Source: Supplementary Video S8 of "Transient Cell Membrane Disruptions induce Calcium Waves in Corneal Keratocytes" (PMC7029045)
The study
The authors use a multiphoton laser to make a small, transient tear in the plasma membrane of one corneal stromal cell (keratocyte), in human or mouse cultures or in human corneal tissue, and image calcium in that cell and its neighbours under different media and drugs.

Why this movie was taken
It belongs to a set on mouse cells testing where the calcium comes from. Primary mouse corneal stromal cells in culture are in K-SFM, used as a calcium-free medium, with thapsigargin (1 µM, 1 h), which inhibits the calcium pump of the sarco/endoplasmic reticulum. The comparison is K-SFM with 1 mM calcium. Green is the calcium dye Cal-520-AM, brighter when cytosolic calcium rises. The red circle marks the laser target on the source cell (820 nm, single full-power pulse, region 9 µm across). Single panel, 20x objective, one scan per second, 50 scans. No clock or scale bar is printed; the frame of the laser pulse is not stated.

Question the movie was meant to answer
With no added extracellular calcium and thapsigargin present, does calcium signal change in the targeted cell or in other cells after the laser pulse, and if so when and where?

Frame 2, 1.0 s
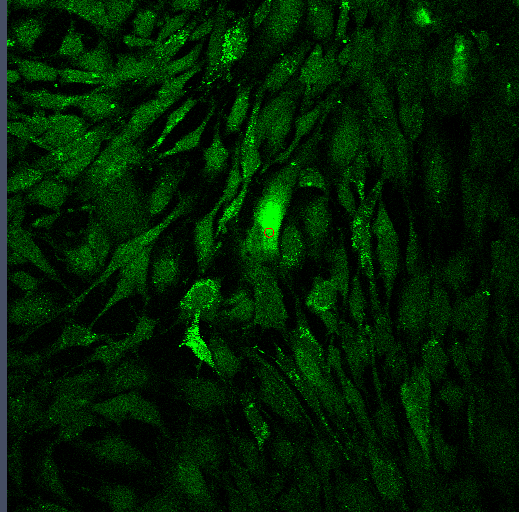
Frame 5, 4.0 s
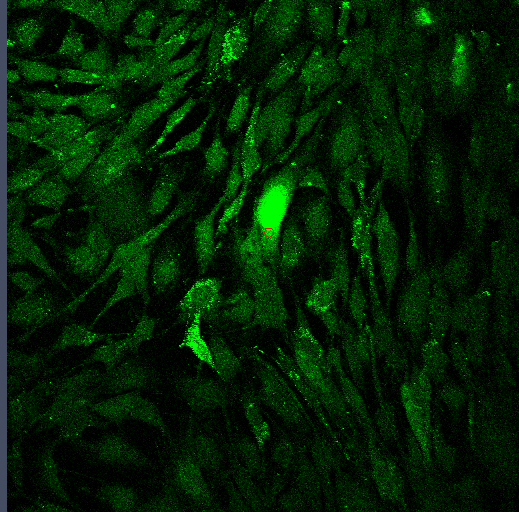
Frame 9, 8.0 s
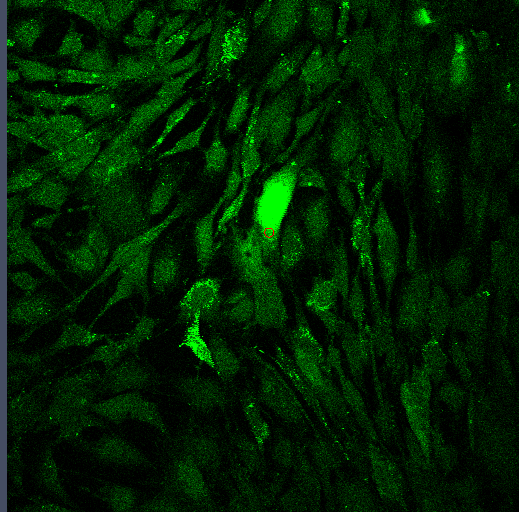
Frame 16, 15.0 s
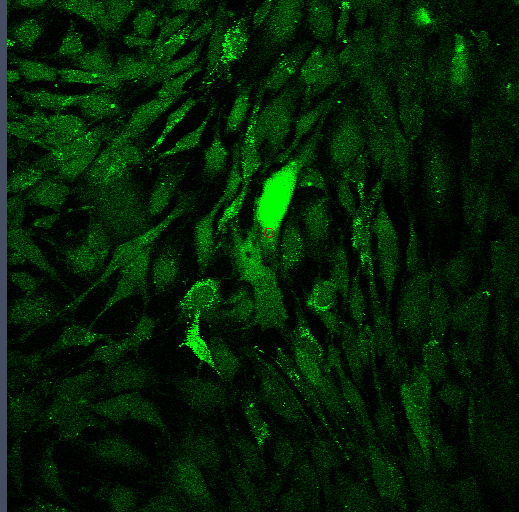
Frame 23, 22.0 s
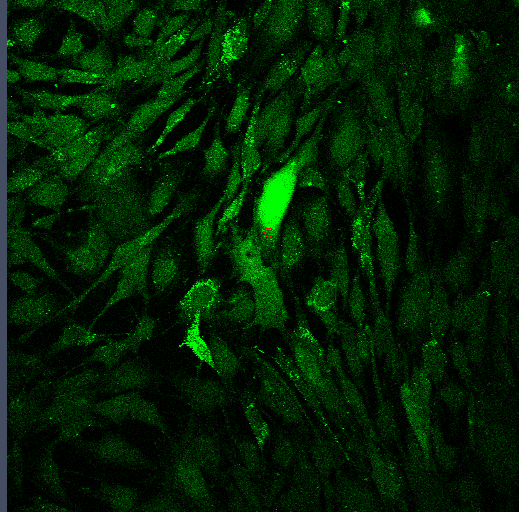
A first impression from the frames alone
One flanking cell fills slowly from the wound end while equally close neighbours stay silent. Frames: the flank's wound-side end brightens in the same scan as the wounded cell. The rise then moves along its body over more than 30 s, and no other adjoining cell changes beyond flicker. Known: secreted ATP would be expected to reach all near neighbours, and ER-driven waves rise abruptly. Inference: calcium or dye passes through one private route. Candidates are selective gap-junction coupling, a shared laser nick, a lobe of the same cell, or laser-induced fusion of two touching membranes. Onset within one scan favours direct continuity or shared injury slightly over slow junctional transfer.

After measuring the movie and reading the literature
Wounded cell's neighbour fills from one end
In one movie of a laser-torn mouse corneal cell with its internal calcium stores disabled, one touching neighbour lights up in the first scan at its wound-facing end and fills over about 25 seconds at a pace simple diffusion could explain; whether calcium came through a shared tear or a cell-to-cell connection is untested.

How calcium got into the neighbour is untested: there is no membrane label, entry dye or junction blocker in this condition, and it is one cell in one movie. What is seen is clear.

With stores disabled and no calcium added, a torn keratocyte should be nearly mute to its neighbours. Here the broad cell below the target still answers. Its inner wound-side margin reaches 70% of its peak in the first scan, while the rest of its near end lags (12-26%). The signal then creeps away from the wound: half-rise at frame 8 at 27 µm, frame 14 at 41 µm, frame 20 at 54 µm and frame 26 at 75 µm. The oval cell beside the target and other measured cell regions within 80 pixels stay within 17% of baseline. Drift and glare do not account for this.

The slow fill itself is not special to the flank. The wounded cell fills in the same way, from frame 2 to frame 18 over 82 µm. A diffusion model gives 20-50 µm2/s, around the 27 µm2/s used for a laser-torn cancer cell. Front shape alone does not prove diffusion.

The entry route is less certain. An extracellular messenger is unlikely because equally close cells are silent. A second small injury to the flank's margin (about 40%) fits the immediate onset, the inflow that dwindles after ten seconds, and a margin that stays relatively brighter than the adjoining source lobe. In one other movie of five, S6, two touching cells also light in one scan and decay differently. Against it, the nearest resolved margin lies about 13 µm from the target centre, outside the 9 µm disc; much of the near end fills gradually; and the source body stayed bright enough to supply it. Gap-junction flow (30%) can cross cells within a scan and remains a serious rival. One continuous cell and fusion are not excluded.

The paper shows the field in Fig. 3a and counts 1.36 responders per wound in this condition, but traces cells whole and does not plot the spread. If the injury reading is right, some of these few responders could be co-wounded; I cannot say how many. Collateral tearing with short-range calcium spread is already described around laser wounds in fly tissue, so this is a new case of a known kind. A membrane-impermeant dye in the medium during the pulse would help: two stained cells for a shared injury, one for junctional flow.

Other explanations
1. Gap-junction flow into one coupled neighbour (about 30%). For: Cx43 present, 18α-GA cut mouse curve area (Fig. 8) though not cell number; gradual inflow after frame 2; cardiomyocyte calcium crosses three connected cells in about 2 s, so one-scan onset does not exclude it. Against: margin F/F0 above the adjoining source lobe; reversed source-flank order late.
2. The flank is a lobe or second body of the same cell (about 17%). For: immediate onset, same filling in both directions. Against: persistent valley between source lobe and flank late (41-45 at x about 256-260), different decay. Not excluded without a membrane label.
3. Laser-induced fusion or bridge (about 8%). For: same-scan onset. Against: levels do not equalise, valley persists.
4. Secreted ATP or an ER wave (about 3%). Against: stores disabled, adjacent cells silent, slow graded filling. In S7 without thapsigargin more distant cells fire after a delay, so that signal is detectable.
5. Glare, drift or focus (about 2%). Against: checks.

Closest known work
Nearest: PMC8476025 (passages opened): pulsed-laser wounds in fly epithelium tear membranes of surrounding cells; the first frame marks torn cells, then calcium spreads through gap junctions about 20 µm in 15-20 s. Same: immediate collateral signal plus slow short-range spread. Left as new: one selectively responding cultured mouse stromal cell with ER uptake blocked and no added calcium, graded end to end; one cell only.
PMC7895973 (passages opened): diffusion from a laser tear, D 27 µm2/s, hole closing 5-7 s; the wounded cell, not a neighbour.
PMC7771078 (passages opened): after laser killing, calcium passes cell to cell in cardiomyocytes, probably by gap junctions; fibroblasts respond rapidly and transiently.
PMC5640625 (passages opened): astrocytes, proximal spread by gap junction, distal by ATP; thapsigargin and calcium-free tested separately.
PMC13597085 (passages opened): wound-induced fusion in fly epithelium, cytoplasm mixing by 2 min.
PMC11023258 (passages opened): same laboratory, corneal epithelium; mouse K-SFM + thapsigargin gives 0.23 responders.

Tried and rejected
Drift, flicker and glare as the cause. Uniform flank rise: rms 12.2 against 3.2-7 for diffusion. Hidden response in other bright adjacent cells: none above 17%. A dark spot at (248,255) as a laser hole: already darkest in frame 1 and stationary. Withdrawn: my earlier statement that the near margin is at full plateau in the first scan; a larger region gives 70%, and 26% in the upper lobe. My flank mask cuts off at x>258 beside the target, so its 10.5 px nearest distance was not used. Cal-520 brightness is non-linear, so integrated gain may overstate later inflow. The pulse falls between frames 1 and 2, so delays within that interval are invisible. Searches for laser fusion or double wounding of adjacent cultured cells found no match.

